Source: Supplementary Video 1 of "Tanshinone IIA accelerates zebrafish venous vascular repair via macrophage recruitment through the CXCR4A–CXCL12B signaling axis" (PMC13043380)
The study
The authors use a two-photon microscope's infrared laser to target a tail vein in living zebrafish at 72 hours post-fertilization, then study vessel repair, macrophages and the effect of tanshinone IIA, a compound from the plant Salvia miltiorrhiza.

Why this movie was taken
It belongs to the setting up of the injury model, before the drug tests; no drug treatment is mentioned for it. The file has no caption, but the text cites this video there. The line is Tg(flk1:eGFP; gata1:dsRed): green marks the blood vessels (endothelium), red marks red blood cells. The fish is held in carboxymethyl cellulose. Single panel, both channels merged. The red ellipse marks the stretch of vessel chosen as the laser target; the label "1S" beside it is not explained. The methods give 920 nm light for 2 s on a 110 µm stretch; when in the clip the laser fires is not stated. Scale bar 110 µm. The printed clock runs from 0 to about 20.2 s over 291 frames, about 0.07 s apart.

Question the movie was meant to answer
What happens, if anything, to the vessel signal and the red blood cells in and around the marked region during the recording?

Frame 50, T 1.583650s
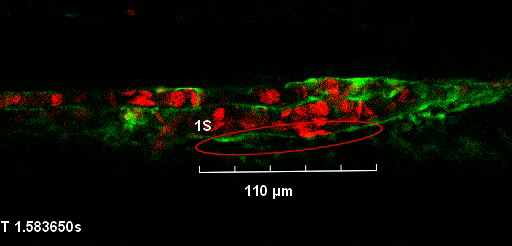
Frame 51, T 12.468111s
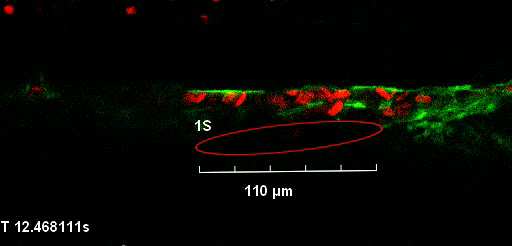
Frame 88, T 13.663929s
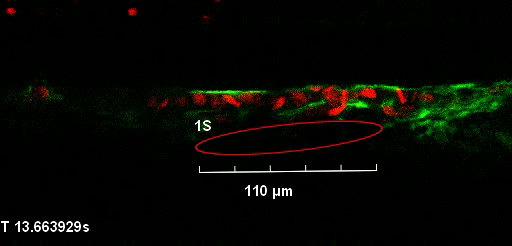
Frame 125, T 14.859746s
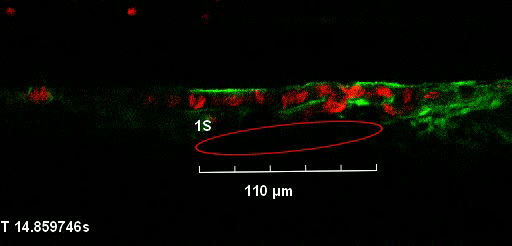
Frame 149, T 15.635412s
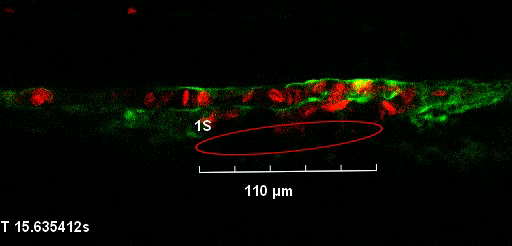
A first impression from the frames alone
About 110 µm of venous wall signal is lost, yet no haemorrhage is visible. Seen: before the gap in the clock the vein is packed with moving red cells behind an eGFP wall. Afterwards, with nearby landmarks back in view (from about frame 166), the wall signal is absent along roughly the ellipse, yet no gata1:dsRed cells spread or collect ventral to it. Established: an open breach in a perfused vein normally lets red cells out. Inference: irradiation may have coagulated or sealed the segment, giving occlusion with endothelial loss instead of an open rupture. Alternatively, bleeding came and went during the unseen 10.9 s or lies out of plane. This matters because a thermally occluded vein and a ruptured vein are different repair models.

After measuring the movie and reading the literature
Lasered vein nearly stops flowing, no bleeding seen
In one fish, after a gap in the recording, about 105 µm of the vein's outer wall no longer glows, the few red blood cells left inside are stuck or barely creeping, and none is seen outside the vein in the imaged plane.

The cause cannot be tested here: the laser pulse falls in a 10.9 s gap, there is one plane and no plasma, clot or death marker. What follows is one larva.

The first reader saw a vein lose its wall signal without bleeding. In the imaged plane both hold. With frames aligned on uninjured vessel landmarks, ventral-wall eGFP drops from about 51 to 5 over 105 µm, while the wall just beyond keeps 63-103%. The dorsal wall and ventral speckles mostly remain, although one short dorsal stretch and the right-hand landmarks dim, so small plane differences exist. Frames 51 to about 148 show a different view and were left out for the wall.

Outside the former wall, up to 34 µm away, no red blob appeared in 123 in-plane frames or in 109 frames when the view was elsewhere. The detector misses objects at one-fifth the brightness of the static clump, so dispersed red signal could escape it. A slight rise in the far band (0.24 to 0.39) in frames 160-245 was not sustained.

Flow is the more informative change. Before the gap, 6 of 8 tracked red objects in the vein moved faster than 10 µm/s. Afterwards none of 12 did, and later none of 7. Movement had not stopped entirely: the left part crept toward the trunk at about 3-6 µm/s until about frame 245, while the right part stayed within a pixel. The lumen area filled by red cells fell from 67% to about 20%. The vessel above still pulsed but slowed from 106 to 29 µm/s.

Near-stagnation suits a blocked or coagulated segment. It differs from femtosecond rupture of mouse arterioles, where red cells pour out within seconds and flow continues, and resembles two-photon cauterization in mouse skin. Laser injury of this vein at this age is already used to produce occlusion, so the outcome is of a known kind. Against a simple block stand the creep, the slowed feeding vessel, which could reflect a general fall in flow, and the missing red cells, which may have drained, been destroyed or escaped unseen. Low flow also reduces bleeding, so no visible bleeding does not prove a seal.

The paper reports the eGFP loss as proof of damage. I viewed all nine figures. Its mechanism drawing shows red cells spilling through the gap, which this recording does not show; I found no statement about stopped flow or bleeding. Low-resolution stills of other larvae show similar wall loss without an obvious red pool. A continuous dextran recording in several larvae would decide whether repair here includes reopening of a blocked vein.

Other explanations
1. Red cells escaped during the 10.9 s gap or out of plane. For: emptied lumen. Against: 0 of 123 in-plane and 0 of 109 other frames with red blobs ventrally; no evident pool in Fig. 1 bright field. About 0.25; may coexist with blockage.
2. eGFP bleached over a still intact wall. Reporter only, so undecided; bleaching alone would not slow cells or empty the lumen. About 0.1 as sole account.
3. Whole-fish drop in flow or pressure on the fish. For: vessel above slows about 3.6-fold and the view shifts. Against: it still pulses while the right part of the vein is static. About 0.2, hard to separate from back-pressure.
4. Wrong plane: rejected after frame 160, true for 51-148.
5. dsRed destroyed in place, or gas bubbles or swollen cells filling the lumen: compatible with the main account, untested.

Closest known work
Nearest: PMC7826895 (opened): 355 nm laser injury of the caudal vein in 3-dpf zebrafish gives fibrinogen-dependent occlusion, mean 72 s or 23 s by background. Same vein and age; different laser, no endothelial readout.
PMC11021487 (opened): two-photon line scans cauterize mouse skin vessels, with wall disruption and stasis. Same kind of outcome; different animal and vessel.
PMC3197572 (opened): femtosecond rupture of mouse arterioles bleeds within seconds while flow continues; the contrasting outcome.
PMC5493593 (opened): vessel rupture and macrophage repair in zebrafish; no flow test. PMC8621365 (opened): chemical vein thrombosis in zebrafish; no laser.
Left as new: only that this tanshinone repair model shows near-arrest without visible bleeding within about 19 s, in one larva.

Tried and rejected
Late red in the ellipse as delayed bleeding: rejected, tissue drift of about 8 px under a fixed overlay. Defocus after frame 160 and global bleaching: rejected. My own first wording, flow fully arrested: narrowed, because slow creep remains on the left. Rim colour as autofluorescence evidence: reference failed (nan), no claim. Ventral-box drift estimate: not used, fixed overlay interferes. A first long-lag displacement test crashed and was rerun by another method with landmark nulls and a moving control.

